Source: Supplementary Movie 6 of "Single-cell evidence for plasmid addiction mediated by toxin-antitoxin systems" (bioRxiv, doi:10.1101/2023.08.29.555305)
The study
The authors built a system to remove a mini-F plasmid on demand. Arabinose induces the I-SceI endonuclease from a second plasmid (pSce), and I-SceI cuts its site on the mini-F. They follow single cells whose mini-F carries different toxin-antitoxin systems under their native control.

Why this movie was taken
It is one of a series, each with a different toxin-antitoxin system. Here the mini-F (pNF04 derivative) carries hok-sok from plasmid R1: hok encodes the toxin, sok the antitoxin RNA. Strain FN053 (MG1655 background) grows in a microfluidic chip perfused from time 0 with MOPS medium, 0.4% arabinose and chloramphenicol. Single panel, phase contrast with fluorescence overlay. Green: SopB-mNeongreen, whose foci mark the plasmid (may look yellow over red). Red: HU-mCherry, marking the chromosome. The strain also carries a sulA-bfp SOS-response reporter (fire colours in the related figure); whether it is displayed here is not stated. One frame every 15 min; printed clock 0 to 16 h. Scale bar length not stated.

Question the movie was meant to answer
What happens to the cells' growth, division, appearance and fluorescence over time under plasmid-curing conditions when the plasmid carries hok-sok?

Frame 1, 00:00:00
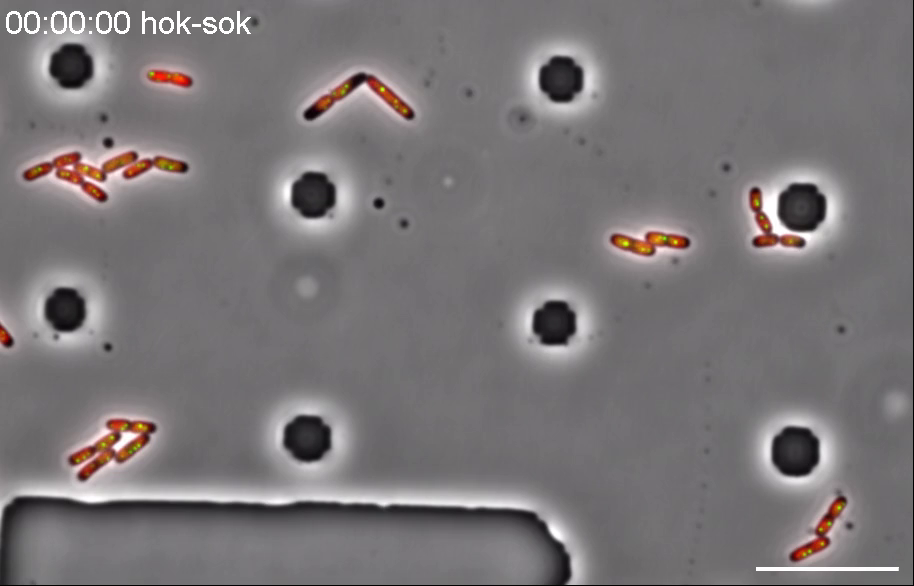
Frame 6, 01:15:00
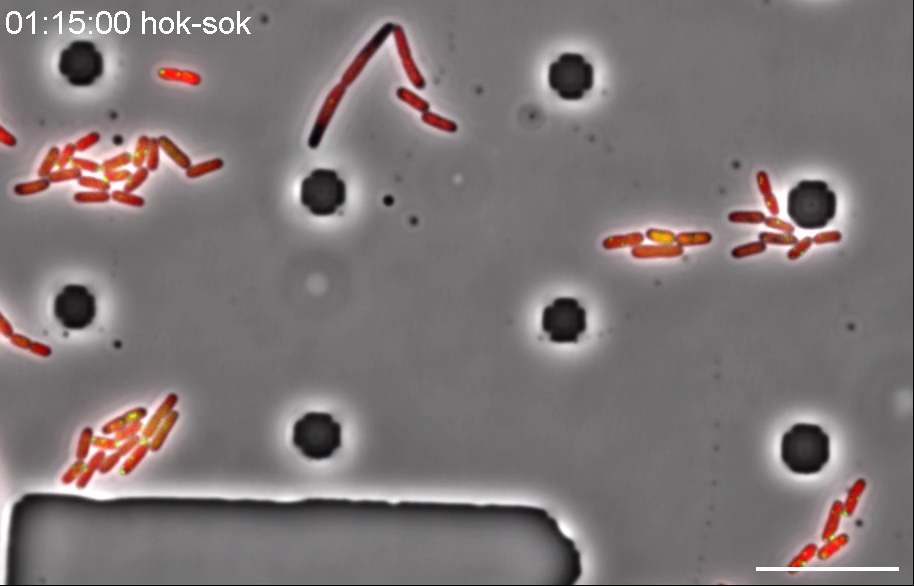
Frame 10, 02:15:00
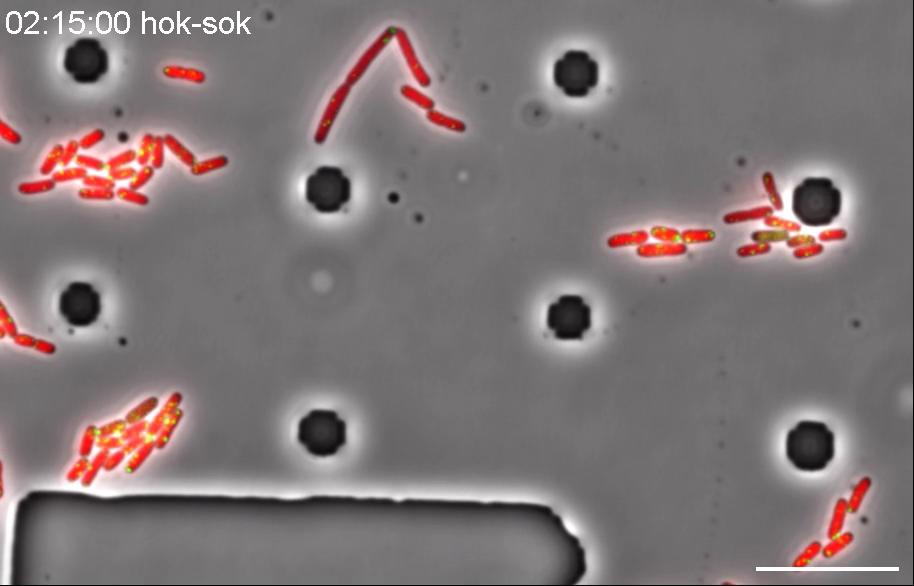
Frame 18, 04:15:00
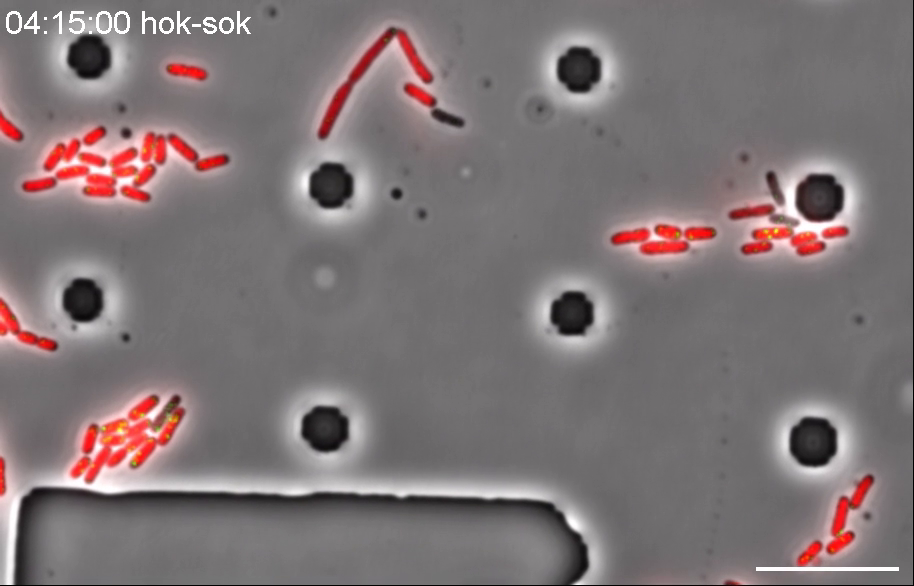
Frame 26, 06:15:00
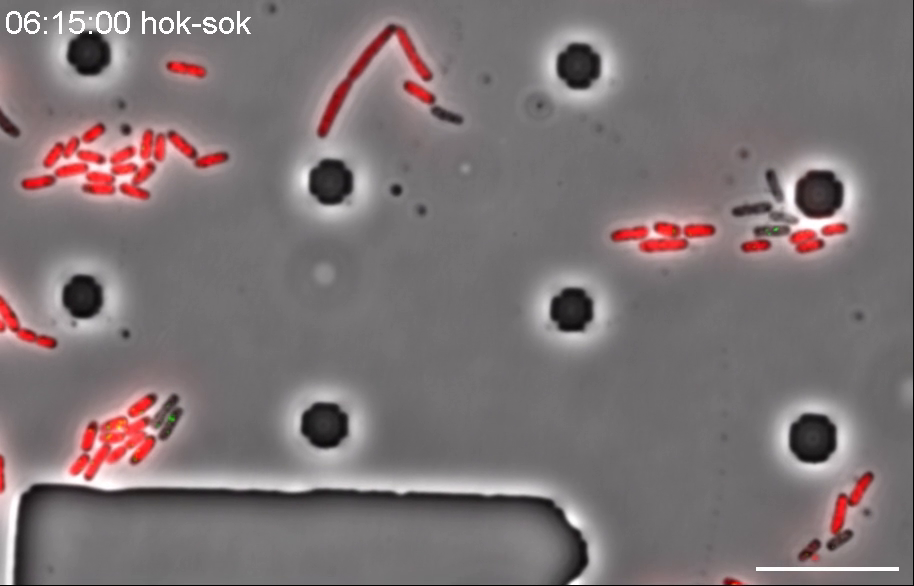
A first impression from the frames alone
HU-mCherry fills the cell, including nucleoid-free ends, in the same 15 min interval in which growth stops. Seen: between 01:15 and 01:30 HU-mCherry spreads into the long cell's formerly empty ends as their strong phase density eases, and most other cells brighten and fill by 02:15. Known: Hok is a membrane toxin reported to collapse the proton motive force. Inference: energy or ion collapse may decondense the nucleoid or release HU from DNA, so nucleoid state could be an early optical readout of Hok, hours before contents are lost. Late mCherry maturation without dilution, and lower phase absorbance, could explain part of the brightening but less easily the spread into nucleoid-free ends.

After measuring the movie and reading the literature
Chromosome marker HU floods cell ends at arrest
In one long bacterial chain whose plasmid carried the Hok toxin, a fluorescent chromosome protein spread into both measured chromosome-free zones within the same 15 minutes that growth stopped, hours before the chain lost its contents; why it spread was not tested.

What is missing comes first: the movie has no DNA stain, membrane-potential or energy signal, no Hok-inactive control and no second hok-sok movie. It can show that HU moved, not why.

It did move. One V-shaped chain had long chromosome-free ends. For six frames its tip held almost no red signal (2-7 grey levels, background about 1) while the chain doubled in length. In frame 7 the tip rose to 54, and to about 110 by 02:30. Over the same step the chromosome-bearing part barely changed, 82 to 86, and elongation stopped. Registered pixels gave the same answer for 2 of 2 empty zones, 7 to 37 and 3 to 57, with the body at 99 to 103 and a pillar unchanged. Maturing mCherry, a display floor or lighter phase contrast would not fill an empty end while leaving the body constant.

The first reader's "nearly all growing cells" goes further than measurement. Short cells have hardly any empty zone before arrest, and the few that could be segmented showed no change in end-to-body ratio. Their dark end caps fade by eye. Brightening follows each colony's own arrest clearly in 4 of 7 boxes; one drifts up earlier, one rises before it stops, and one was badly segmented. The near-doubling of total red is a separate matter and may include late maturation.

Is it only growth arrest? With tacAT and vapBC, empty zones grow or persist as growth slows, and 18 of 19 followed zones were still dark 1.5 h later. However, 9 of 19 filled partly later, a few within 30 min by crude tracking. Loss of HU confinement may therefore accompany dying more widely; what stands out with hok-sok is its coincidence with arrest. The empty-vector, ccd and higBA movies add little, lacking a comparable arrest.

A pore-forming toxin that drains energy or ions is a reasonable cause; HokB leaks ATP (PMC6094483, abstract). HU leaving DNA, the nucleoid expanding, or mCherry cut from HU would look alike. At 15 min sampling it is no earlier than growth arrest, only earlier than loss of contents.

The source text and published version report arrest, SopB at edges and ghosts, not HU. Fig. 5C shows filled hok-sok cells at 1-2 h without comment. Supplementary Figure 5 was unavailable. The nearest opened paper, on Lpt, reports nucleoid condensation. A DNA stain beside HU-mCherry and a potential dye at 1 min intervals would decide.

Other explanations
1. Late mCherry maturation without dilution. For: total red keeps rising after arrest. Against as cause of filling: body flat while tip goes 2 to 54; tacAT cells look bright at 4 h with ends empty. Likely contributes to brightening; as cause of filling 0.04.
2. Display floor or lower phase absorption. Against: a floor or gain change would raise body and tip together; tip phase changed by 8 levels and red is measured above phase. 0.03.
3. A general result of growth arrest or dying. Against: tacAT empty fraction rises 0.001 to 0.100 by frame 25, vapBC reaches 0.049 at frame 15, and 18 of 19 followed zones were still dark 1.5 h later. For: the empty fraction later falls (tacAT 0.036, vapBC 0.002 at frame 33); 6 of 10 tacAT and 3 of 9 vapBC zones later exceed 40, e.g. vapBC 23 to 53 and tacAT 27 to 66 within 30 min (simple patch tracking that could drift onto the body). 0.2.
4. mCherry cut from HU: untested, would look the same. 0.07.
5. I-SceI or arabinose alone: the other movies share the treatment without filling at arrest, though empty-vector cells do not arrest. 0.03.
6. HU release versus nucleoid expansion: not separable without a DNA stain.

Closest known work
Nearest opened on the phenomenon: PMC6811638 (passages): type I membrane toxin Lpt in E. coli causes membrane damage and nucleoid CONDENSATION by DAPI (mean area 478 to 153 px), and cites the same for Fst. Same: membrane toxin changes the nucleoid. Different: opposite direction, DNA stain, overexpression, 2 h sampling. It does not contradict this movie, since HU and DNA may part.
Nearest opened on the experiment: PMC10899753 (passages), the source's published version; SopB at edges and ghosts, no HU spread.
Abstracts only: PMC11352940 (Lpt-like, condensation); PMC6094483 (HokB pores, ATP leakage); PMC6338858 (LL-37 slows HU and stiffens DNA); PMC7403156 (histone H2A depolarises membrane, reorganises chromosome); PMC11575346 (TisB and protein aggregation); PMC12009437 (halting transcription/translation collapses nucleoid).
Left as new: the timed spread of HU signal into empty zones as growth stops under native hok-sok, in one chain.

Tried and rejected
Per-cell tip/body segmentation kept too few isolated cells before arrest (0-3 per frame) to test the claim; where cells were kept, hok-sok ratios were already about 0.74-0.84 and stayed there, so it gives no support for filling in short cells. The empty-fraction measure replaced it and does detect visible empty zones in tacAT, vapBC and ccd. Display floor, registration, repeated frames and phase density were checked and do not explain the filling. "HU spread precedes arrest" is not supported: same interval. A leftover folder (other6) read by a check was not opened by me and is not used. Long-cell profiles at frames 50+ in a check measured the wrong object and are ignored. My earlier statement that only a few control zones filled later was too weak: it is 9 of 19.

